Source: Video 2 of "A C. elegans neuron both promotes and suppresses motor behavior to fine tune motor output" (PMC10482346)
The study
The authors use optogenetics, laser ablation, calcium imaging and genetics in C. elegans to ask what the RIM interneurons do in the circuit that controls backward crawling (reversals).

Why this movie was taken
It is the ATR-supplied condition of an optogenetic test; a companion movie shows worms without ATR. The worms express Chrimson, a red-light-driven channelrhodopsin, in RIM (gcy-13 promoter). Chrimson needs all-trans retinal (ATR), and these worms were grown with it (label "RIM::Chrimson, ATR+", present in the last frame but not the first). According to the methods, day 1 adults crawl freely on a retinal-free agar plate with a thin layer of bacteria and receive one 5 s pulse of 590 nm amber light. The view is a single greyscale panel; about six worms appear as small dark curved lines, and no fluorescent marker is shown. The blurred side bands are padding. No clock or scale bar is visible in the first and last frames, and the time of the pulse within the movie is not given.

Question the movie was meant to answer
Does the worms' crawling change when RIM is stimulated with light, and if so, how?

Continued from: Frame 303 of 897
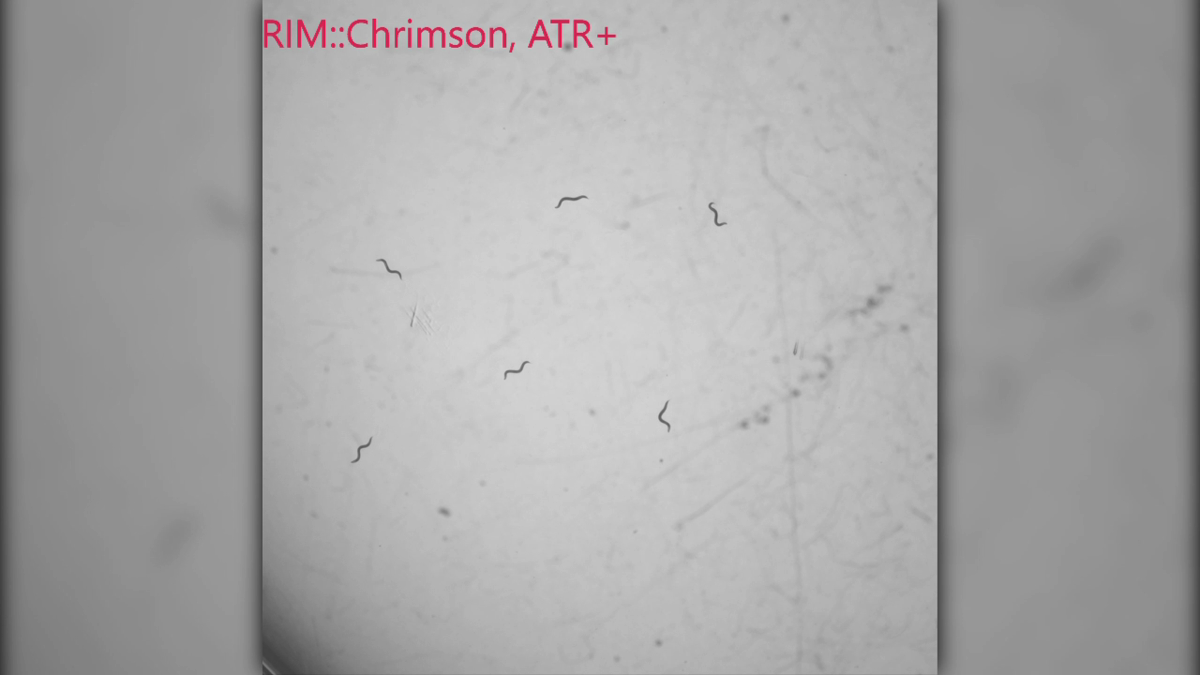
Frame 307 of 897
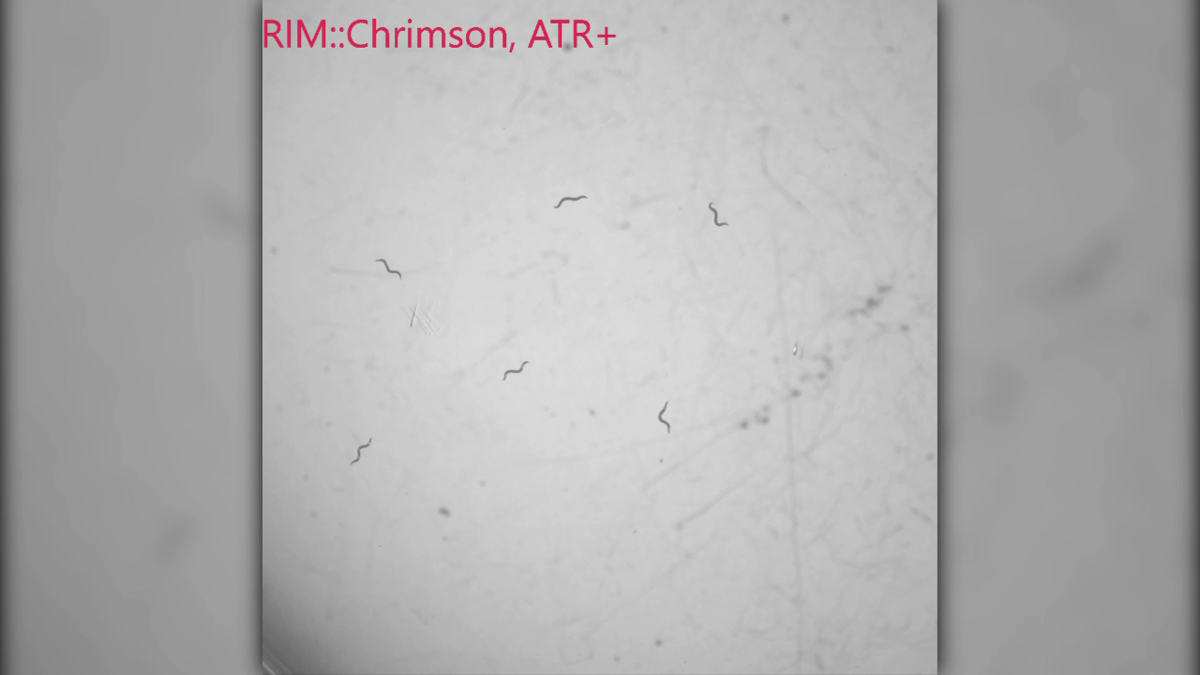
RIM is probably being driven from about now. The whole plate brightens, the worms stand out less darkly and a sharp glint appears on the agar beside them, as expected if the amber lamp switched on between these frames. No marker confirms this, so another change in lighting remains possible. If it is the pulse, light is opening the retinal-loaded Chrimson, cations are entering RIM, and its depolarisation should be spreading through gap junctions to AVA and AVE while tyramine and glutamate release rises.

The bodies have not answered yet. All six worms keep their bends, and the central, uppermost and lower left worms slide at most a few hundredths of a body length, apparently still along their tracks, with no visible stop or reversal. That does not argue against activation: the signal must still reach motor neurons and muscle, and four frames are too few to show a change of direction. The notes up to here therefore serve as the pre-stimulus baseline.

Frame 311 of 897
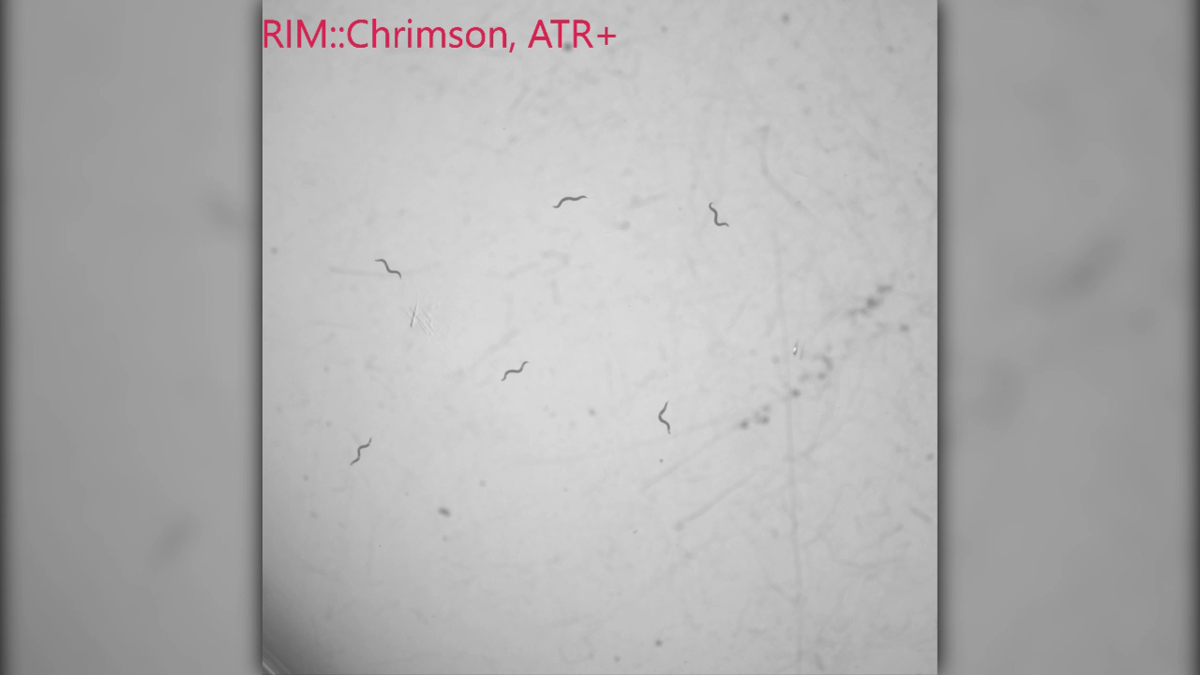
The worms have not yet visibly changed their crawling, although RIM is probably still being depolarised: the plate keeps its raised brightness over these four frames, which fits a sustained lamp pulse better than a brief flicker. All six animals hold their bends. The central, uppermost and upper left worms slide at most a few hundredths of a body length, apparently in the directions they were already going, so nothing shows that forward drive has given way to backing.

The worms' earlier pace, roughly half a body length per hundred or so frames, would match ordinary crawling on food if this interval is only a fraction of a second. In other work, reversals driven through this circuit commonly take several tenths of a second or longer to become visible. Current may therefore already be reaching AVA and AVE without having altered A-type motor neuron output and muscle enough to move the body backward.

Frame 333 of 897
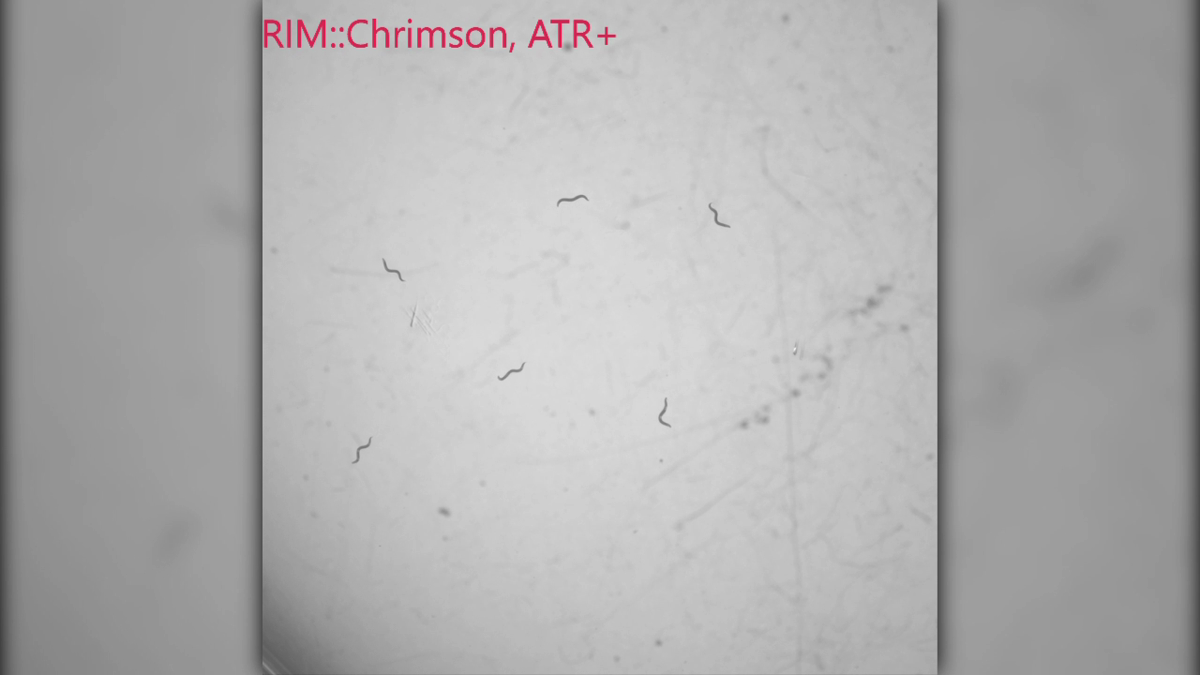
The worms' motor circuits are switching from forward crawling to backing almost together, less than a second after the lamp probably came on. The uppermost, upper left and lower right worms advance for only the first few frames and then slide back along their own tracks, by roughly a tenth to a sixth of a body length. The lower left worm continues until about frame 321 and then retraces a little under a tenth. The upper right worm stops at about the same moment and has only begun to edge back. The central worm alone keeps advancing.

The lighting stays bright, so RIM is probably still depolarised. Five animals on different courses and at different phases of their waves changing direction within about a quarter of a second of one another are unlikely to be reversing by chance; a shared trigger is much more likely. The latency of roughly 0.2-0.4 s fits current spreading from RIM into AVA and AVE and then through A-type motor neurons to muscle. Tyramine may also quiet AVB through the chloride channel LGC-55, as shown in other work (PMC8570696). The central worm's delay could reflect a lower Chrimson level or a stronger forward state; nothing here tells which.

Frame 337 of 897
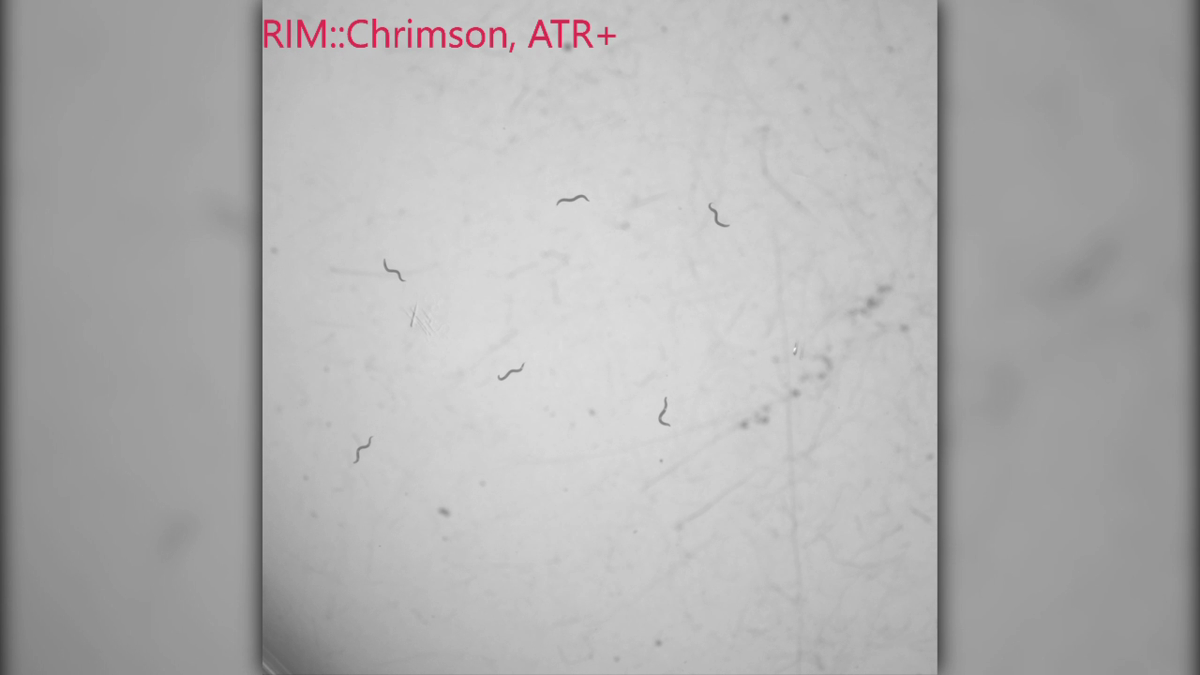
The worms that have switched direction keep backing, each by only a few hundredths of a body length over these four frames. The uppermost, upper left, lower left and lower right worms all slide back along their tracks with their bends kept, the upper right worm edges the same way, and the central worm still creeps forward. Each step is close to the resolution limit, but in the five backing worms it continues the direction of the last interval, which is what a sustained reversal would produce.

The plate stays bright, so RIM is probably still depolarised. Steady backing rather than a stall suggests that AVA and AVE drive now exceeds forward drive in these animals and is recruiting A-type motor neurons. In the central worm the forward side apparently still holds.

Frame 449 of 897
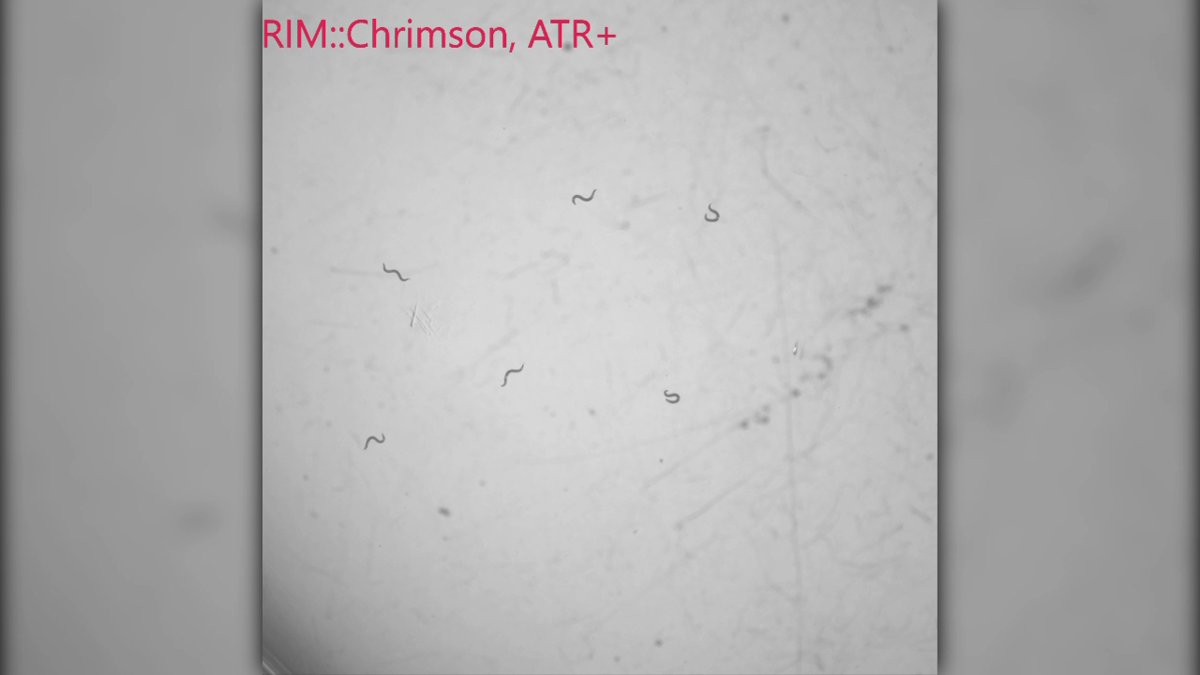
All six worms have now reversed while the plate stays bright, so the signal presumed to start in RIM has reached muscle throughout the group. The lower right worm backs without a break for another 0.8 body length; bends form at its former trailing end, the tail, and sweep toward the head as the body folds into a compact S. A tail-to-head wave of this kind is the pattern A-type motor neurons produce under AVA and AVE drive. The uppermost worm backs about half a body length, and the upper left and upper right worms a third or so. The central worm crawls forward until about frame 363, some 1.6 s after light onset, then backs about a third of a body length.

Most of these reversals end with the light still on. The upper right worm swings its head end deeply to one side from about frame 381 and starts forward; the upper left follows at about 393, and the uppermost and central worms at about 417. The lower left worm backs about 0.4 body length, bends its head end sharply while edging forward, then backs another 0.3 from about frame 409.

Continued light therefore does not hold most worms in reverse. Waning Chrimson current, recovery of AVB or entry into the turning phase could each release them, and the lower left worm's second bout shows that one animal can reverse twice within the pulse.

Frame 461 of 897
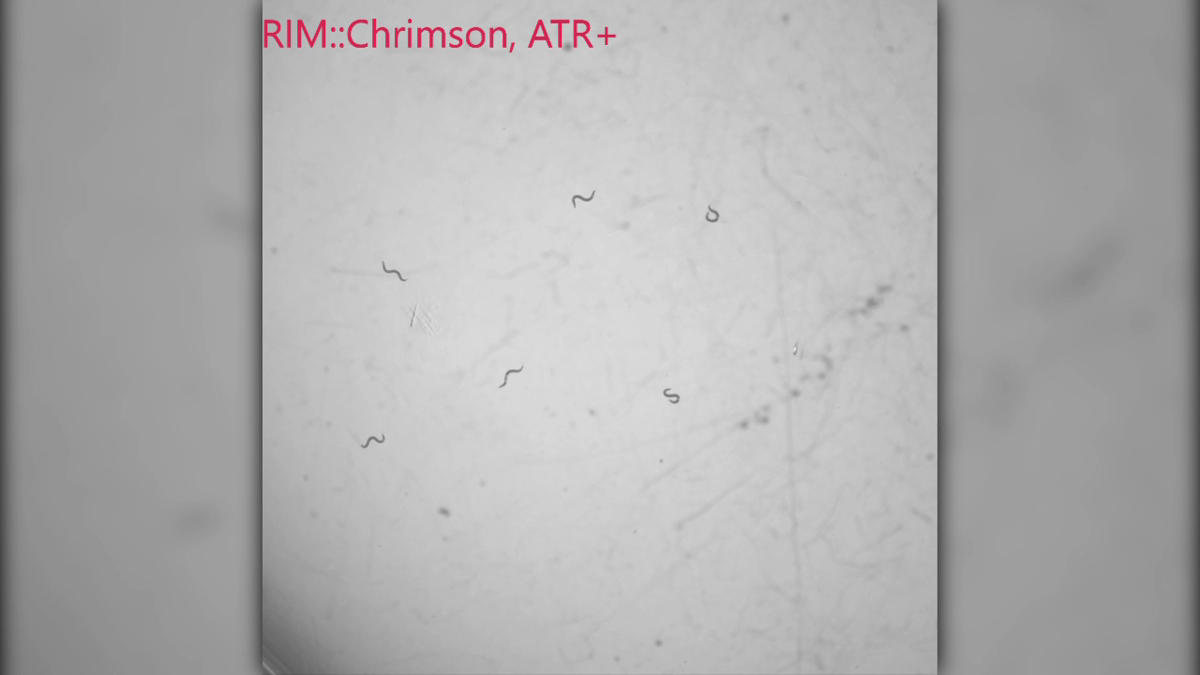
The worms have moved into different phases of the response, and the upper right worm's motor circuit is now driving an omega turn: its head end, which had bent sharply as its reversal ended, curls round until it nearly reaches the rear of the body. In other work, tyramine released by RIM deepens the turns that follow reversals by acting on SER-2 in motor neurons (PMC8570696), so this could be a delayed effect of the same drive, although this animal also looped before the pulse.

The lower right worm is the only one still backing, by about a tenth of a body length, with its S-shaped wave moving toward the head. The lower left worm has just stopped backing and begins to edge forward. The uppermost, upper left and central worms creep forward by several hundredths of a body length, continuing the recovery they began earlier.

The plate remains bright, so RIM is probably still depolarised, yet forward drive has regained most of the group. The end of a reversal therefore seems to be set within each animal rather than by the lamp.

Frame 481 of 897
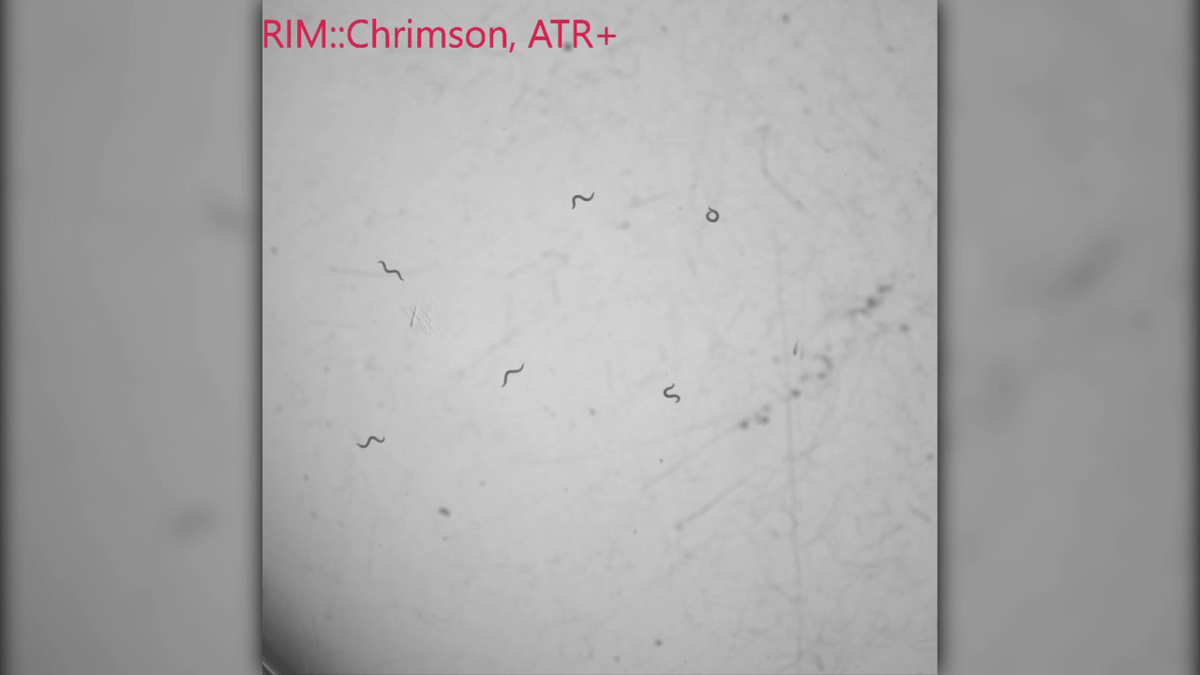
RIM has probably just lost its light drive. Between the last two frames the plate returns to its dimmer level, the worms stand out darkly again and the glint vanishes, reversing the changes that marked the presumed lamp onset. If this is the end of the 5 s pulse, it lasted about 174 frames, or roughly 35 frames per second. Chrimson closes within milliseconds in other cells (PMC5577340), although released tyramine and ongoing AVA and AVE activity could outlast it.

The upper right worm brings its head against the rear of its body and closes into a ring while the light is still on, so muscles along one side are holding the deep contraction of an omega turn. The lower right worm backs another 0.2 body length, still in the reversal that began just after light onset. The central worm halts its recovery at about frame 465 and backs again by slightly less than a tenth, so reversal drive can return during the pulse. The two left worms crawl forward by about a tenth and the uppermost by less.

Nearly all of this precedes light-off, so it says nothing yet about what happens when RIM is released.

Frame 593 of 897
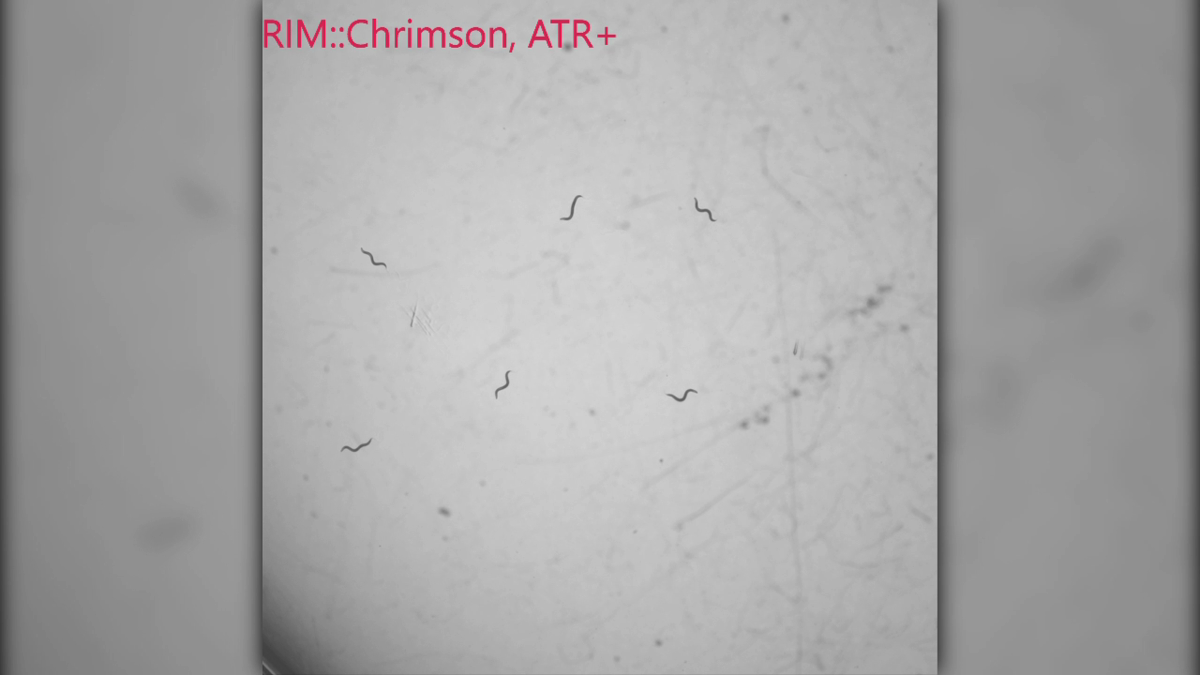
The worms' motor circuits settle back into forward crawling now that RIM has lost its light drive. The switch comes after light-off in only two animals: the lower right worm goes on backing for about half a second, until roughly frame 500, then opens its S and crawls about 0.6 body length on a new course, and the central worm ends its small second reversal at nearly the same time. This short lag is compatible with AVA and AVE activity or tyramine outlasting the light, with AVB and B-type motor neurons then regaining control.

The upper right worm completes its omega turn: the head slides past the tail, emerges by about frame 521 and leads the body into a shallow wave, while the tail is drawn through the last of the loop. The two left worms and the uppermost worm simply continue the forward crawling they had resumed during the pulse, by about 0.4-0.6 body length. The uppermost and central worms follow their heads into a steeper heading.

Recovery in all six within about three seconds fits a transient effect of RIM drive, but because four had stopped backing before light-off, the loss of light cannot be what ended those reversals.

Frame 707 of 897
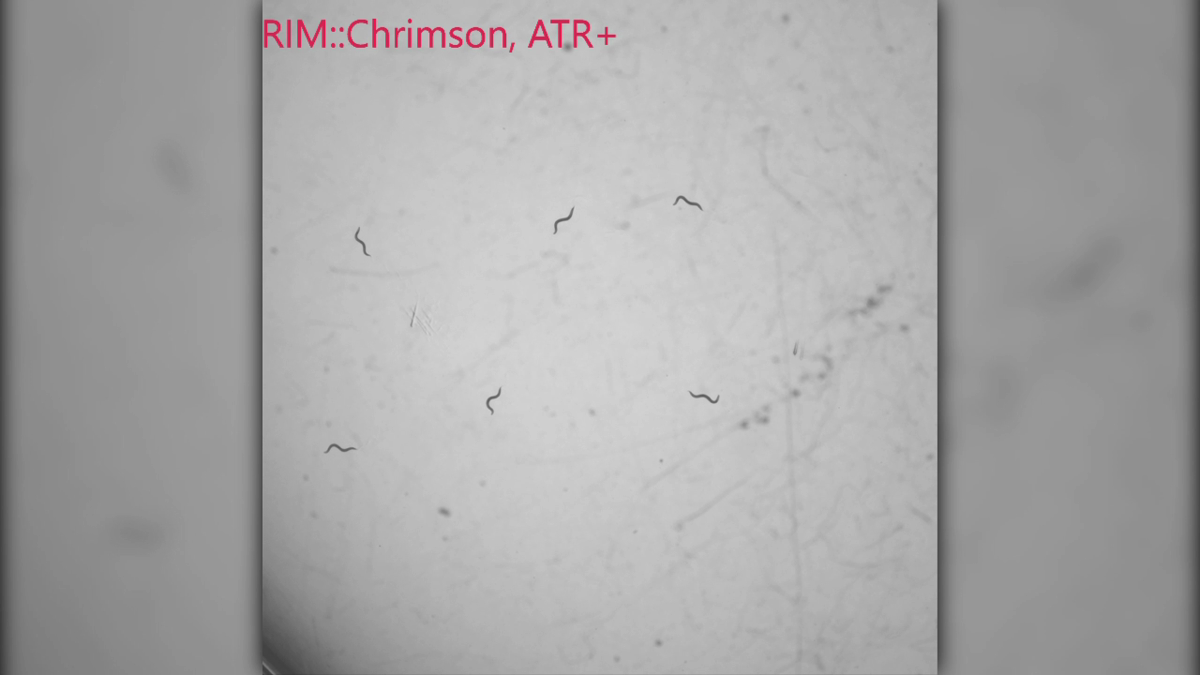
All six worms keep crawling steadily, so their motor circuits have probably stayed in the forward state about 6.5 seconds after presumed light-off. Each covers roughly 0.4 to 0.7 body length at about the pre-pulse pace, with no stall or backing.

The lower right worm shows the propulsion best: a new bend forms near its leading end and stays almost fixed on the agar while the body slides through it. Muscle is therefore passing contraction toward the trailing end. If the head leads, as its steering suggests, B-type motor neurons are probably carrying this wave under AVB drive. The central worm curls its leading end to one side, and the upper left worm bends onto a steeper heading, as in ordinary steering.

The deep bends of the two right-hand worms have not returned, which strengthens the case that any effect of RIM drive was temporary. Attributing the earlier change to RIM still requires comparison with the retinal-free worms.

